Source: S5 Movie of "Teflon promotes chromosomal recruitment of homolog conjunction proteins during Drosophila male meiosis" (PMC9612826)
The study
Drosophila males pair homologous chromosomes without crossovers, using the proteins SNM, UNO, MNM and TEF (together SUMT). The authors study what TEF does, using mutants, tagged proteins and overexpression.

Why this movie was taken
It belongs to a set of live recordings of spermatocytes overexpressing TEF-EGFP alone, SUM (without TEF) or SUMT. Here all four proteins are overexpressed with the spermatocyte driver bamP-GAL4-VP16. Green shows UNO-mCherry; magenta shows the histone His2Av (chromosomes). Both are display colours; the caption gives the histone tag as both GFP and mRFP, GFP being more likely. Normal spermatocytes have three major chromosome territories before division, and the strong UNO spot marks the paired X and Y chromosomes in the nucleolus. One panel, several cells from opened testes, spinning disc confocal, maximum projection of 40 planes 0.5 µm apart. Frames are about 45 s apart, 1 h 45 min in total (clock h:min:sec). Scale bar 7 µm.

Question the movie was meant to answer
How are chromosomes and UNO arranged, and how do they behave through meiosis I, when all four proteins are overexpressed?

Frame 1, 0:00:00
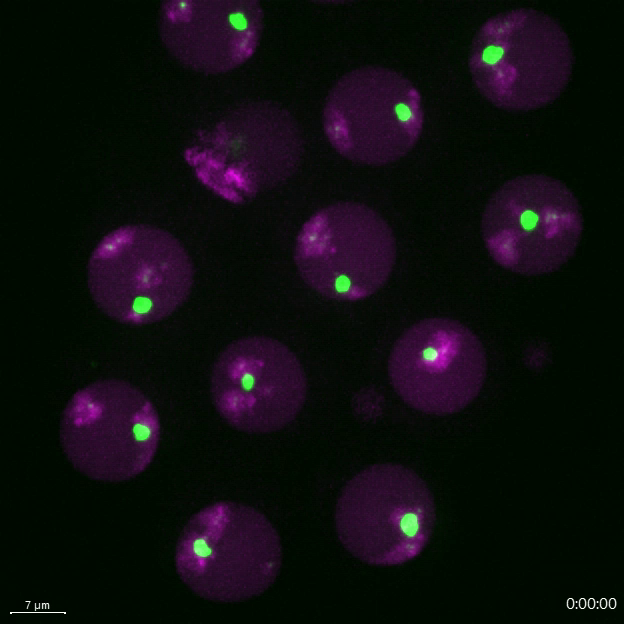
These are primary spermatocytes in late prophase I, preparing to separate homologs that were never joined by crossovers. In normal males, SNM, UNO and MNM hold the X-Y pair at the rDNA in the nucleolus, and TEF is additionally needed on the autosomes. The large bivalents sit in separate territories, condense after nuclear envelope breakdown, and are pulled apart in anaphase I; earlier work indicates that separase cleaves UNO to release them. Here all four proteins are in excess, so the test is whether extra linker alters territories, concentrates at new sites, or resists separation.

At present the cells have not entered division. Nearly all nuclei are round, about 12-13 µm across, and smoothly bounded, with soluble His2Av filling the nucleoplasm, so their envelopes are probably still intact. The chromatin is diffuse and gathered in two or three territories, some perhaps overlapping in projection. UNO-mCherry forms one dominant compact body per nucleus, beside or within a territory, as expected for the nucleolar X-Y pair. Fainter UNO dots mark several other territories, plausibly autosomal conjunction sites. Despite overexpression, UNO is therefore not spread along all chromatin. One nucleus has coarse, bright chromatin pressed to one side and almost no UNO; it may be damaged or another cell type.

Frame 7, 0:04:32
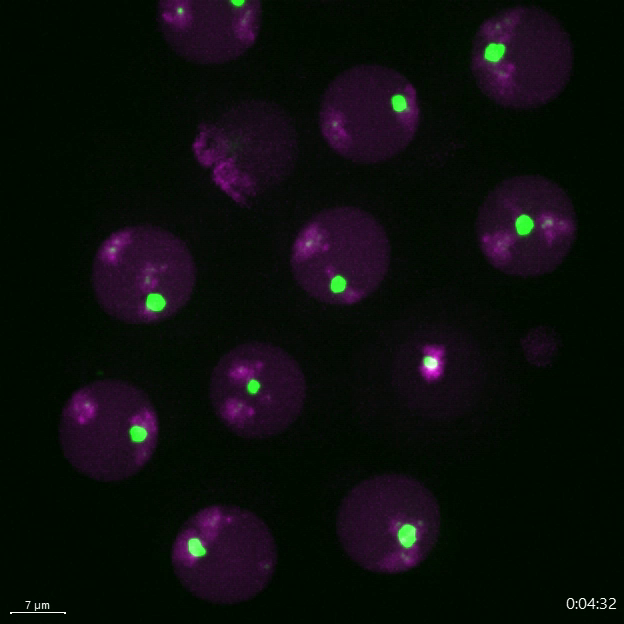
One spermatocyte has entered meiosis I, while the others remain in late prophase with territories and UNO bodies essentially unchanged. In the dividing cell, the chromatin draws together within about two minutes into a single compact mass roughly 3 by 4.5 µm, presumably driven by rising Cdk1 activity and condensin. As compaction finishes, soluble His2Av drains from the nucleus into a faint surrounding haze between about 3 and 4.5 min, so the envelope has become permeable and the cell is in prometaphase I.

The bright UNO body stays compact and is now embedded in the chromatin, so its linker has neither dispersed nor been removed at envelope breakdown, as expected if separase acts only at anaphase. Normal cells usually form several distinct bivalents on the way to metaphase; here all visible chromatin already lay together at the start. Excess SUMT may be tethering the bivalents around the UNO body, but overlap in projection could also hide separate ones.

The abnormal nucleus's coarse chromatin splits into two clumps and dims without any UNO focus, favouring damage over division.

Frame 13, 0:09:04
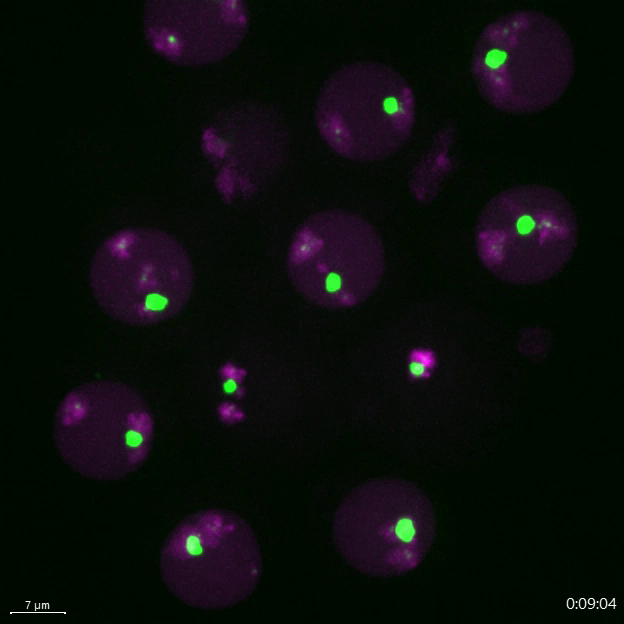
A second spermatocyte enters prometaphase I. Its soluble His2Av drains from the nucleoplasm between about 6 and 8.3 min, so its envelope has become permeable, while its diffuse territories tighten into two clumps about 5 µm apart. The compact UNO body sits between them, against one clump and with a little chromatin beside it, plausibly the X-Y pair. Excess SUMT therefore does not always gather all chromosomes into one mass by envelope breakdown, which weakens tethering as the general explanation for the first cell. Spindle microtubules, unlabelled here, will probably bring these clumps together.

In the first cell the chromatin stays one mass, but the UNO body now lies at its edge. Either the mass has turned or the X-Y bivalent has shifted, so its earlier "embedded" position may have been overlap in projection. UNO stays bright and compact in both cells, with no sign of linker removal or homolog separation. The other spermatocytes remain in late prophase.

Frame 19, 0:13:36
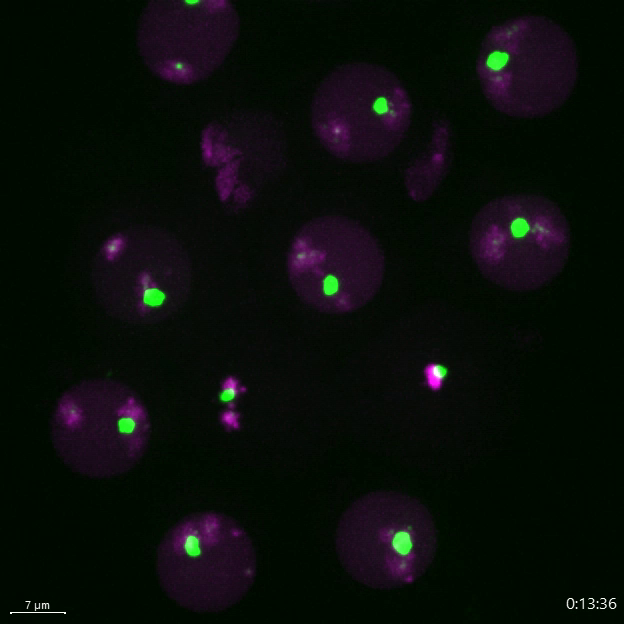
A third spermatocyte begins prometaphase I: its soluble His2Av falls sharply between about 12 and 13.6 min, so its envelope is becoming permeable. Its chromatin has tightened into two clumps about 7 µm apart, one against the large UNO body and the other keeping a fainter UNO focus, probably autosomal linker. This again argues against obligatory tethering of all bivalents.

In the second cell, the clumps move from about 5 to 4 µm apart and the UNO body shifts onto one of them. Microtubules are probably drawing the bivalents toward a common position, although turning of the group could shorten the gap in projection.

In the first cell, the chromatin compacts further while the UNO body crosses to the opposite edge. The mass is probably turning, or the X-Y pair is moving around it, under spindle forces. UNO stays compact and no homologs separate.

The abnormal nucleus brightens again, so its earlier dimming was not steady degradation and may reflect focus.

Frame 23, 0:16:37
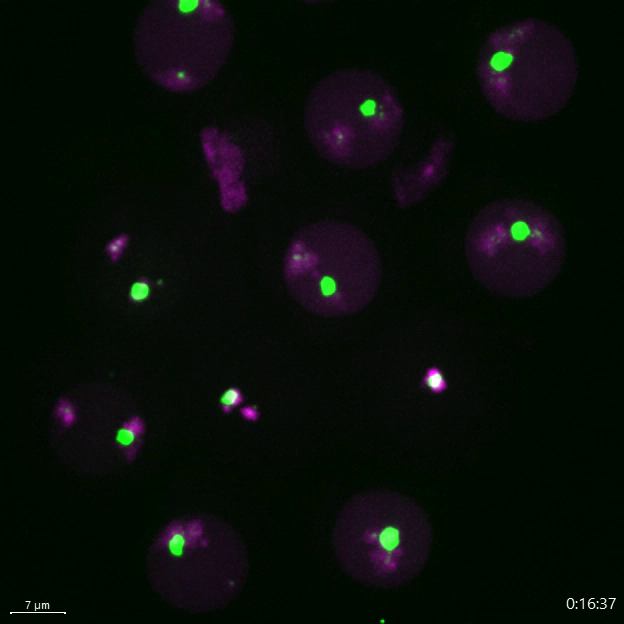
A fourth spermatocyte enters prometaphase I: its soluble His2Av drops sharply between about 15 and 16.6 min, so its envelope has become permeable. Its chromatin tightens into two clumps about 9 µm apart, with the UNO body against one. Four neighbouring cells have now done this over about 13 min. Spermatocytes of one cyst share cytoplasm through ring canals and enter meiosis nearly together, so these may be cyst mates responding to a shared rise in Cdk1 activity.

In the second cell, the clumps stay in line until about 15.9 min; then within 45 s the smaller one swings around its partner, leaving them about 3 µm apart. Such an abrupt move suggests microtubules pulling on its kinetochores. It also argues against a rigid link between the clumps.

In the third cell, chromatin beside the UNO body compacts until largely masked by it, and a small UNO speck lies apart, with no clear chromatin. The main UNO bodies persist, so these cells show no sign of anaphase I.

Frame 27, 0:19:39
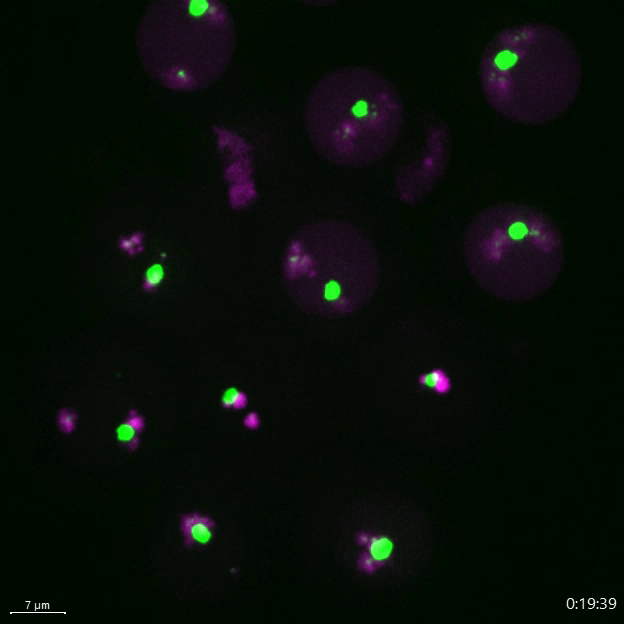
Two more neighbouring spermatocytes, the fifth and sixth, enter prometaphase I. Soluble His2Av drains from the fifth mainly between about 16 and 18.5 min and from the sixth between about 17.5 and 20 min. Six of this group have now broken down their envelopes over some 15 min, strengthening the cyst-mate interpretation.

In the fifth cell, territories draw together around the UNO body, leaving only a tiny His2Av speck about 6 µm away, perhaps the small fourth-chromosome bivalent. The speck carries a weak UNO focus and already lay apart near the nuclear rim in prophase, so it has kept its distance rather than been pulled off. The sixth keeps lobed clumps beside its large UNO body. Chromosome grouping therefore varies between cells; excess SUMT could promote clustering, but starting position and projection overlap also matter.

In the third cell, the main groups close from about 6 to 5 µm, probably through spindle forces. Chromatin reappears beside its UNO body, so the earlier masking was largely overlap. In the first cell, the UNO body swings off the chromatin toward one edge. UNO bodies remain compact, and no homologs separate.

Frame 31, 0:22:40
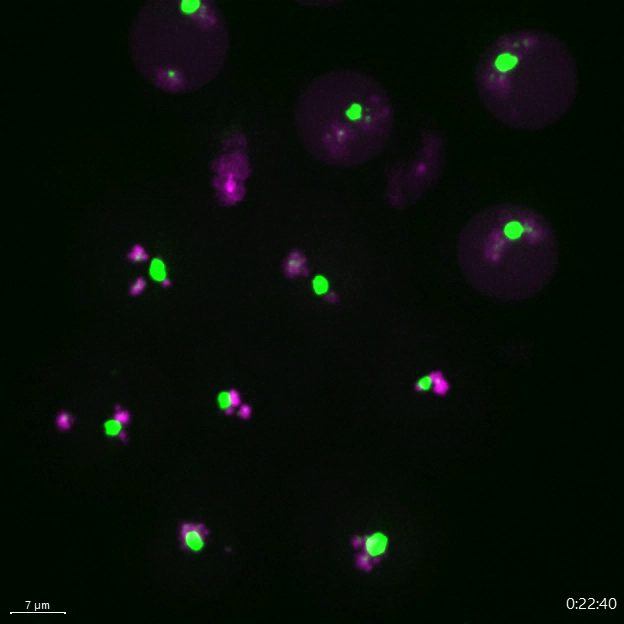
A seventh spermatocyte enters prometaphase I, losing most of its soluble His2Av between about 20.4 and 21.9 min as its envelope becomes permeable. Its larger chromatin clump keeps faint UNO foci, while the compact UNO body carries only a small piece of visible chromatin. Seven neighbours have now begun division, still consistent with one cyst.

In the third cell, the chromatin beside the UNO body resolves between about 21 and 22 min into a larger clump that swings away and a tiny piece that stays. The cell now shows two clumps plus the UNO body, plausibly two large autosomal bivalents and the X-Y pair, its chromatin largely masked. The earlier association was therefore overlap or loose contact, further evidence against obligatory tethering.

In the fourth cell, the distant clump closes on the UNO body from about 7.5 to 6 µm, and the second cell's clumps nearly touch, probably as microtubules gather the bivalents. The first cell shows no anaphase about 18 min after envelope breakdown, and UNO bodies persist throughout.

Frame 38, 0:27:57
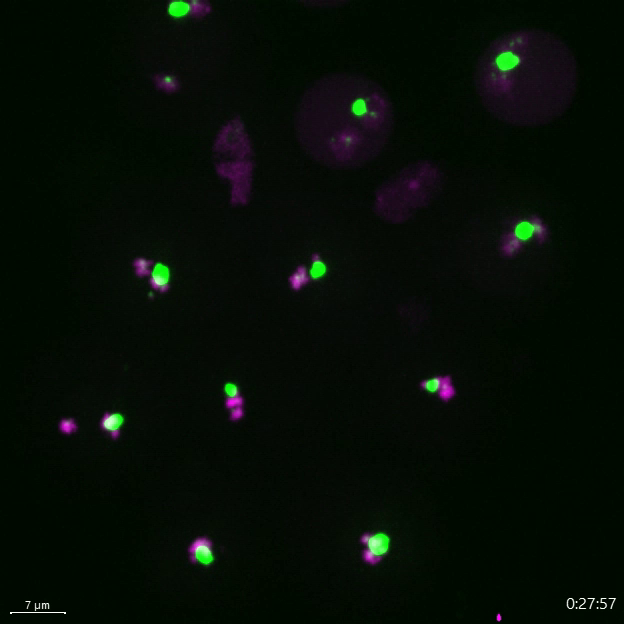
Two more spermatocytes, the eighth and ninth, enter prometaphase I, losing most of their soluble His2Av at about 24-26.5 and 25.7-28 min. The eighth keeps two well-separated clumps, the distant one with its own UNO focus; in the ninth, territories flank the UNO body.

In the second cell, two chromatin clumps and the UNO body settle into a row by about 25.7 min and hold it. This may be a metaphase I arrangement seen edge-on, with spindle forces balanced across the bivalents. In the seventh cell, the UNO body and larger clump close from about 4 to 2.5 µm, mostly between 24 and 25.7 min, and turn together; the third cell's clumps also gather at the UNO body. The fourth cell's distant clump remains about 6 µm away. UNO bodies persist without anaphase.

The abnormal nucleus and a similar neighbour reshape while still lacking UNO. Since bamP-GAL4 drives germline expression, somatic identity now seems likelier than damage.

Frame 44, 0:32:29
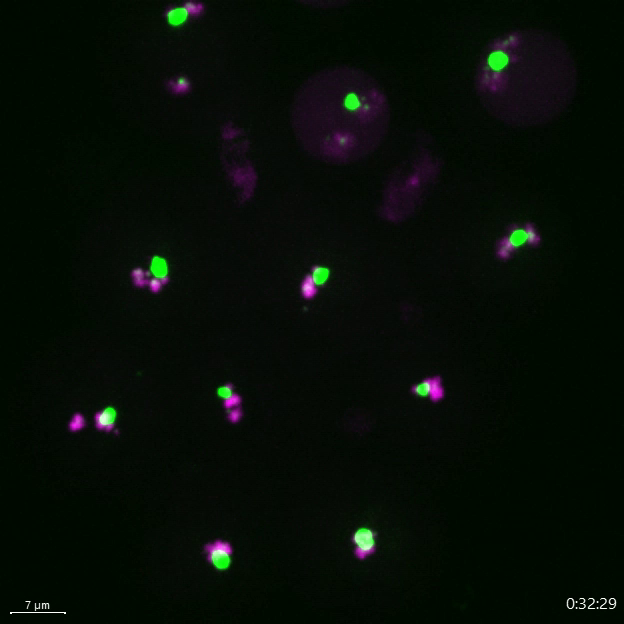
Prometaphase I continues to gather the bivalents, and no spermatocyte newly enters division. In the fourth cell, the distant clump finally closes on the UNO-bearing group, from about 5.7 to 3.6 µm, with the largest step within 45 s and a slow drift afterwards. A freed bivalent capturing opposing microtubules could move this way. A tiny chromatin piece also separates slightly from this group, perhaps the fourth-chromosome bivalent.

In the third cell, the UNO body moves off the chromatin and exposes two distinct clumps, so close grouping again need not mean fusion. The eighth cell's clumps remain about 9 µm apart, while the ninth's chromatin condenses on both sides of the UNO body. The second cell holds its row, consistent with balanced spindle forces.

The first cell still shows no anaphase about 28 min after envelope breakdown; meiosis I normally takes tens of minutes, so this is not yet evidence of delay. UNO bodies persist in all the dividing cells. Two spermatocytes retain soluble His2Av and remain in late prophase.

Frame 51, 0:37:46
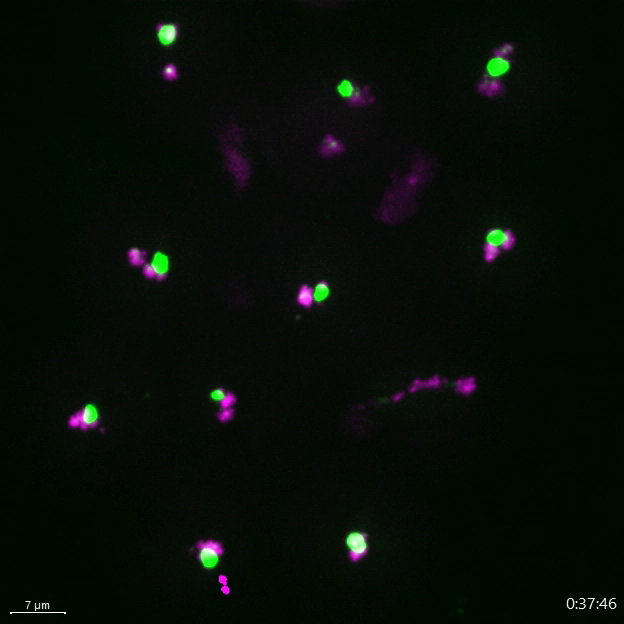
The first spermatocyte enters anaphase I about 32 min after envelope breakdown, and its chromosomes separate abnormally. By about 35.5 min a small chromatin piece leaves one side while the UNO body is still nearly full size; by 36.3 min the main chromatin is pulling apart and UNO has shrunk by about a third. Within another 1.5 min UNO is reduced to faint traces, and the chromatin becomes a beaded chain at least 10 µm long, with one compact clump at one end. UNO bodies elsewhere stay bright, arguing against bleaching and fitting local loss of linker, probably through separase cleavage. The stretched chromatin, instead of two clean groups, suggests some homologs or bivalents remain connected while spindle forces pull. Residual SUMT below detection or DNA entanglement could hold them.

The last two prophase cells become the tenth and eleventh to enter prometaphase I, losing soluble His2Av at about 32-35 and 34-37 min. In the eighth cell, the UNO-bearing group closes on the distant clump, from about 9 to 5 µm, mostly between 34.8 and 37 min; the fourth cell's groups now meet. Both fit bivalent gathering by microtubules.

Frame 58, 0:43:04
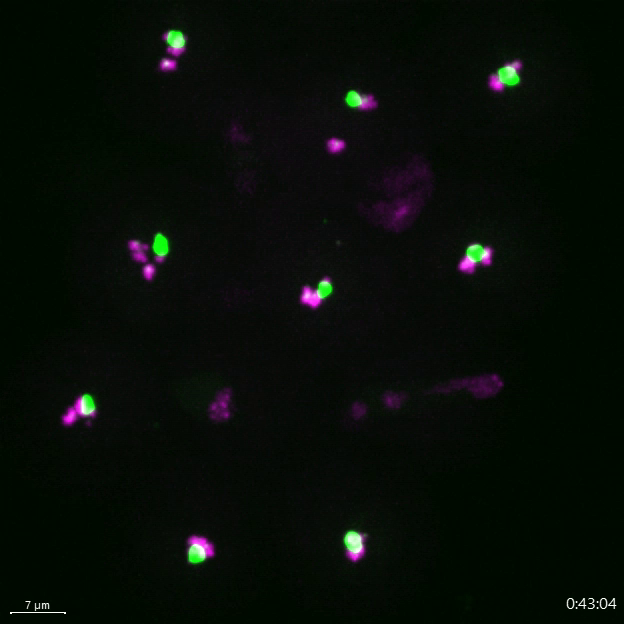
A second spermatocyte, apparently the one that had held its chromosomes in a row, loses its linker about 30 min after envelope breakdown. Its UNO body shrinks by 38.5 min and is gone by about 39.3 min, leaving a faint haze, while UNO stays bright in the other prometaphase cells. This repeats the abrupt, cell-by-cell loss expected from separase activation. Yet its chromatin remains one lobed cluster about 3 by 4.5 µm and dims. Homologs may still be connected despite visible UNO loss, although separation along the viewing axis would be hidden.

In the first cell, the beaded chain smooths, fades and breaks into one large, tailed mass and two small ones, spread over about 19 µm. This fits decondensation as the cell leaves anaphase I, after probably unequal segregation.

The eighth cell's clump closes on its UNO body from about 5 to 3 µm, probably through spindle forces. One late-entering cell compacts its two clumps but keeps them far apart, so gathering still varies between cells.

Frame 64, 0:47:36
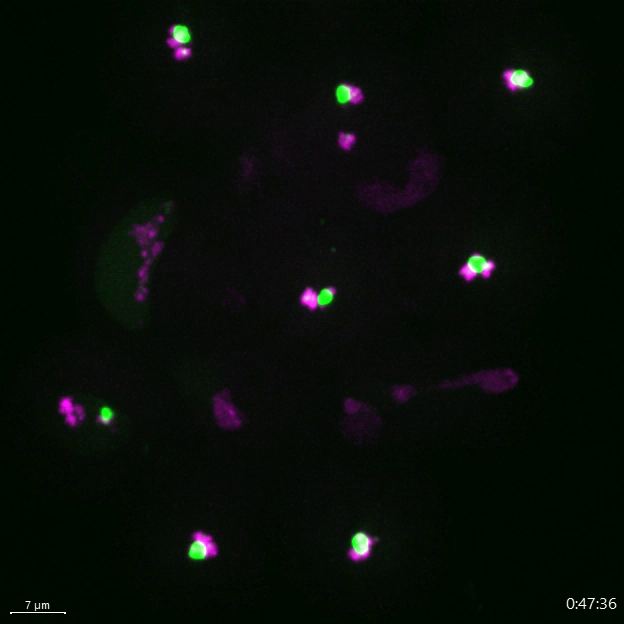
A third spermatocyte now loses its linker and enters a disordered anaphase I. Its UNO body is still large at 43.8 min, has halved by 44.6 min, and by 45.3 min is only traces at one end of the chromatin. As it shrinks, UNO haze fills a sharply bounded, lens-shaped area about 8 by 16 µm, well short of the whole cell. Freed UNO therefore stays soluble rather than being destroyed at once, as expected if separase cuts it, and something confines it. That is probably the spindle envelope, a membrane layer known to surround the meiotic spindle in fly spermatocytes [PMC5004606]. The cell's clumps are drawn into a beaded chain about 12 µm long, not two clean groups. With the first cell, this makes incomplete homolog separation a recurring outcome; lingering UNO traces fit residual linker, though entangled DNA remains possible.

In a fourth cell, the UNO body shrinks from about 46.8 min and moves some 4 µm from the lobed chromatin, probably the start of anaphase.

A faint round His2Av patch beside one of the first cell's small masses dims, then brightens. A weak patch already lay there at about 30-33 min, before this cell's anaphase, so it may be another nucleus drifting through the imaged depth. The second cell's chromatin smooths, still as one mass. The other spermatocytes keep bright UNO bodies.

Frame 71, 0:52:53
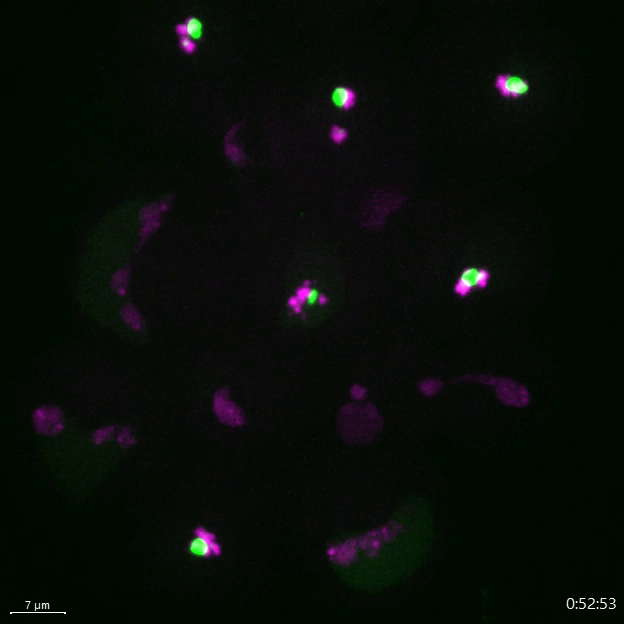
Separase activation now appears to spread through the cyst: the fourth, sixth and seventh spermatocytes to enter prometaphase lose their linker within about 5 min, while the fifth still keeps a large UNO body. In the fourth cell UNO is gone by 49.1 min; in the sixth its body shrinks at 49.1 min and is gone by 50.6 min, as haze fills a spindle-shaped area about 8 by 14 µm. Soluble UNO again seems held inside the spindle envelope. Both cells draw their chromatin into beaded chains about 10 µm long or more, so disordered anaphase I is now common.

In the seventh cell, the first changes coincide: within 45 s, by 52.1 min, chromatin starts to loosen into several pieces, the UNO body loses about 15% of its area and haze begins to spread. Bivalents thus begin to open while most of the aggregate remains. Small autosomal linker pools could be used up sooner than the large body even if separase attacks both together.

The third and fourth cells' chains break into unequal masses that smooth out, as expected on decondensation. The first cell's pale sphere, now about 6 µm wide and sharply bounded, resembles a nucleus without visible chromatin, but it has waxed and waned and need not belong to this cell. The tail on this cell's large mass persists, perhaps an unresolved bridge. Five cells retain bright UNO bodies and remain undivided.

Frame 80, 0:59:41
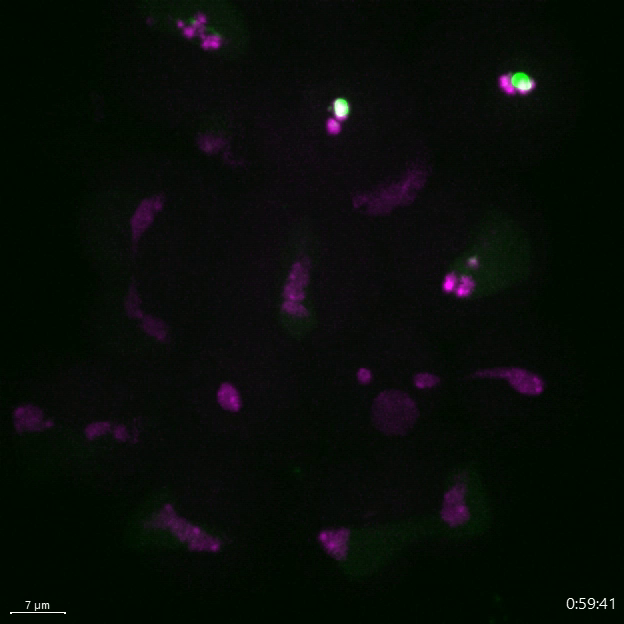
Linker loss continues through the cyst: the fifth, eighth and ninth spermatocytes start anaphase I. The fifth does so only after the sixth and seventh, about 37 min after its own envelope breakdown against 31-33 min for most neighbours, so separase activation is timed cell by cell. In the fifth and eighth, chromatin loosens into several pieces while a shrinking UNO body remains, then UNO falls to traces. In the ninth, UNO collapses between about 56 and 59.5 min as haze fills the presumed spindle region, exposing a small UNO-tinged chromatin piece, plausibly sex-chromosome material, beside two still-compact clumps.

The sixth cell's chain resolves into two substantial masses that move from about 8 to 16 µm apart. Chains can therefore be transitional, although equal segregation is unproven. In the third cell the UNO haze splits into two lobes at about 56 min and the cell outline is notched by 59.7 min, so cytokinesis begins although a chromatin thread still spans the waist. Haze fades in the third and fourth cells, so freed UNO is probably degraded slowly.

The first cell's pale sphere drifts away from the adjacent small mass, so it is not re-forming around that chromatin. Two cells keep bright UNO bodies; in one, the distant clump closes from about 4.6 to 2.6 µm.

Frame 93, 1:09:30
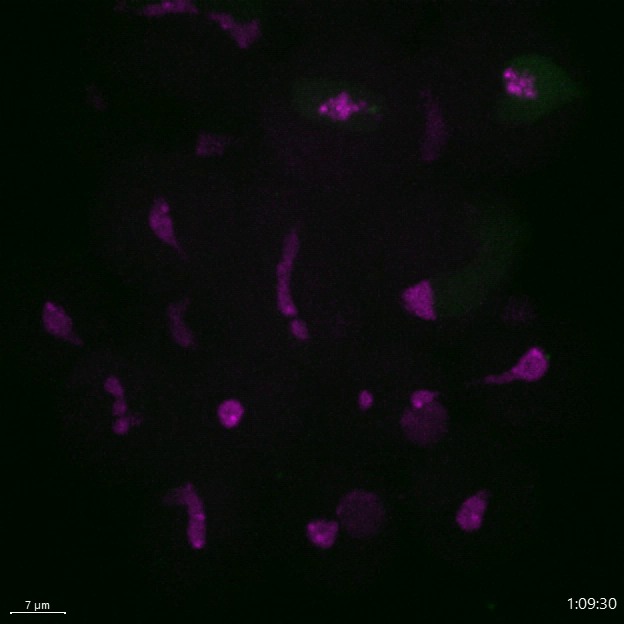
The tenth and eleventh spermatocytes now dissolve their linker, so all eleven have entered anaphase I. Linker loss spans about 32 min across the group, matching the spread of envelope breakdown. Each cell loses its UNO body about 31-37 min after its own breakdown, which argues against overexpression arresting any of them in metaphase. In the eleventh, chromatin loosens by 1:06:29 beside a shrinking UNO body, then breaks into pieces with a last UNO focus trailing at one end. In the tenth, UNO collapses between 1:06:29 and 1:08:45, leaving a chromosome cluster in soluble haze.

Cytokinesis proceeds in earlier cells despite uneven chromatin. The third cell has become two rounded bodies by about 1:04, and in the sixth the haze between the two masses is pinched to a thin bridge by about 1:02.

The ninth cell's visible chromatin gathers into one wedge at one end of its haze, suggesting that most chromosomes went to one pole, unless a sister mass lies outside the imaged depth. Another cell's chain stretches from about 8 to 14 µm and pinches off a small piece, whereas the topmost cell's chain resolves into two masses.

A second pale sphere appears beside one of the sixth cell's masses, first as a small cap at 1:00 and then as a full disc by about 1:04, and the first again touches chromatin. A nucleus drifting into the imaged depth would look like this; a compartment forming after anaphase remains possible.

